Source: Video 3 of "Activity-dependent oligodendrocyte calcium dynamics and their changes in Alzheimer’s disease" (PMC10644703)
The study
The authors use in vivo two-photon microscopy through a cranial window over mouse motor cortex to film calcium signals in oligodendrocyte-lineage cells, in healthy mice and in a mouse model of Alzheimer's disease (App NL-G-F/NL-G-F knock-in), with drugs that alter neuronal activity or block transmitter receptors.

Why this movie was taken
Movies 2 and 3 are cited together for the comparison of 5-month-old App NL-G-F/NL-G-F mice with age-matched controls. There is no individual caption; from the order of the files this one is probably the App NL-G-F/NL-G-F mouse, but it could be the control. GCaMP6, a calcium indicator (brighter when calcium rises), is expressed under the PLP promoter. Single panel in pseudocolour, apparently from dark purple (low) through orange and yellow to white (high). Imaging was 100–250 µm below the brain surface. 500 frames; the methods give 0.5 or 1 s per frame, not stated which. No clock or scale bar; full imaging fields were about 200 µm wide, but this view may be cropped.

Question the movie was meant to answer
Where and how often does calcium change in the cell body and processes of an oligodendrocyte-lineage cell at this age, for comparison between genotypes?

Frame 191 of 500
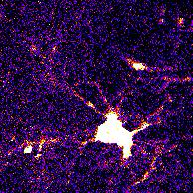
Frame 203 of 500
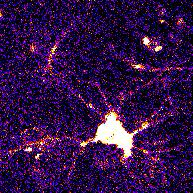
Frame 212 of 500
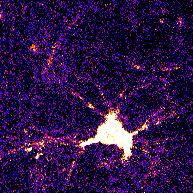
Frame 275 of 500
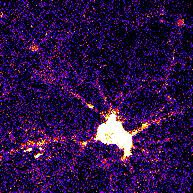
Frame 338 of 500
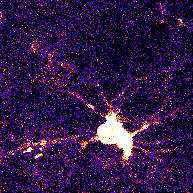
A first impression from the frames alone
Intense mobile spots cluster around the two active periods of the neighbouring distal domain. The frames show the domain strongly raised at 188-209, on a plateau to about 247, and raised again at about 470-493. The intense parentless spots in the dim area directly above were noted at 199-204, 217-219, 465 and 480-482. Three of these four episodes fall inside the domain's active periods and the fourth comes about 5 frames before one. The domain is active for only about a fifth of the movie. The notes treat the two phenomena as unrelated. If the dim area is a vessel lumen, slow or stalled blood-borne cells could accompany a local calcium response in a perivascular oligodendrocyte-lineage process. A shared small depth change, or chance with so few episodes, could also explain the match. The link is inference from a post hoc pattern.

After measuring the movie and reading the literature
Passing flashes near an oligodendrocyte, link unproven
Brief bright flashes in one small patch, probably blood cells or particles passing through a vessel, occur in 10 episodes of which only 3 fall while the neighbouring oligodendrocyte branch is active, so their apparent link with that branch is not established.

The movie shows one oligodendrocyte-lineage cell. A swollen part of a process above and to its right flares at frame 189, stays raised to about 247 and rises again at 471-493. Just above, bright spots flash and vanish. The first reader listed four flash episodes, three inside the flares, and suggested that slow or stalled blood cells accompany a local calcium response.

Both phenomena are real. An automatic detector recovers every listed flash and confines them to one patch; two control boxes give none. Focus and position are stable.

The list was incomplete. The detector also finds flashes at 23, 47, 306, 335, 369 and 434, while the domain rests; three are plain by eye. In all, 3 of 10 episodes fall in active periods (shift p=0.20). Frame by frame the match is better: 10 of 83 active frames against 7 of 417 resting, p about 0.03. But flashes come in bursts, and without the burst at 199-204 the domain's p is 0.28.

Some measurements went the other way. Nearby processes taken together match the flashes at p=0.012, and 4 of 15 nearby blocks pass p<0.05. This falls to p=0.08 when each episode counts once. The part outside the domain depends on the burst at 480-483. The lowest p values in the movie are mostly on a distant upper-left branch, and several branches were bright near frame 200. A weak shared drive is therefore possible. It was not significant for either Video_1 patch (0.062, 0.240) or for Video_2 (0.688).

Order argues against flashes driving the process in the first period: the burst begins ten frames after the flare. In the second, one flash precedes the rise by about five frames. Nothing stalls: 17 of 21 detections last one frame and the longest three.

What are the flashes? Seen: they jump, look elongated and fill a discrete patch; Video_1 has two similar patches. Labelled leukocytes flowing in mouse cortex look distorted and stay in one plane for 0.5-1 s (PMC9128835). Inferred: passing blood cells or platelets in a small vessel, about 70%. No plasma dye was used, so vessel identity is untested.

The source paper's five figures and the text I read do not discuss this. Oligodendrocytes often sit on capillaries (PMC10069068), so nearness alone is expected. A practical caution remains: unmasked vessel flashes could be counted as calcium events, though I did not test whether this paper's method counts them. I mark the proposed clustering 'not real' in the sense of not holding up once all episodes are counted.

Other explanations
(1) Shared slow drive (brain state or local flow) acting on traffic and several branches: about 15%. For: joint near-block p=0.012; near blocks outside the domain and tail also match (p 0.036-0.056); several branches rise at 188-212. Against: episode-weighted p=0.08 for near blocks and 0.33 for domain plus tail; the non-domain match vanishes without 480-483 (p 0.35-0.50) and the domain match without 199-204, so each rests on one burst; a random disc in the same movie scores as high 6.2% of the time; different branches are active in the two periods.
(2) Passing or stalled cells trigger the process: about 5%. Against: no stall, longest detection 3 frames; the first burst (199) comes 10 frames after the domain rise (189); no clear domain rise at 23, 369 or 434. For: 465 precedes the second rise by about 5 frames.
(3) Depth change: about 3%. Against: stable puncta and x-y position.
(4) Coupling specific to this domain. Against: in the movie as a whole 7.0% of process blocks pass p<.05, and the lowest p values (0.002-0.006) are mostly on the upper-left branch. For: 4 of 15 nearby blocks pass against 0 of 12 and 2 of 51 at the next distances.
For the spots themselves: mobile granules in a cell, or GCaMP microdomains, about 25%. For: one detection lasts three frames; small size. Against: most positions jump each frame. Detector noise: excluded by confinement.

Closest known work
Nearest: PMC9128835 (opened, passages): flowing leukocytes in mouse cortex appear distorted and stay in one plane 0.5-1 s. Same appearance and duration; differs in antibody label and no glial calcium. Left as new: only the proposed timing link with a process, which is not established.
PMC11537984 (opened, passages): leukocytes stall in capillaries of Alzheimer's model mice, driven by pericyte calcium. Nothing stalls here.
PMC10069068 (opened, passages): 17.7% of motor-cortex oligodendrocytes sit on vessels; structural and slice work in what I read.
PMC10709653 (opened, one keyword search): calcium microdomains in OPC processes; pericytes and larger vessels cropped out.
Five searches gave no title or opening that links passing blood cells to oligodendrocyte calcium.

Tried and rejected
Detector noise (0 events in two control boxes). Focus or registration change. Exactly repeated frames (none). Stalling (longest detection 3 frames). My earlier statement that nothing lasts beyond two frames was too strong: 1 of 21 lasts three. Coupling in Video_1: the left-edge patch first gave 6 of 24 nearby blocks at p<.05, at least as high in only 0.6% of random discs, which went against chance; widening the patch mask to take in flicker at its rim left 1 of 14 and joint p=0.62, so I read it as spill from the patch, though the wider mask also removes real nearby blocks. Video_2: 1 of 48 near blocks, p=0.688. Processes near and far are correlated, so block counts are descriptive.

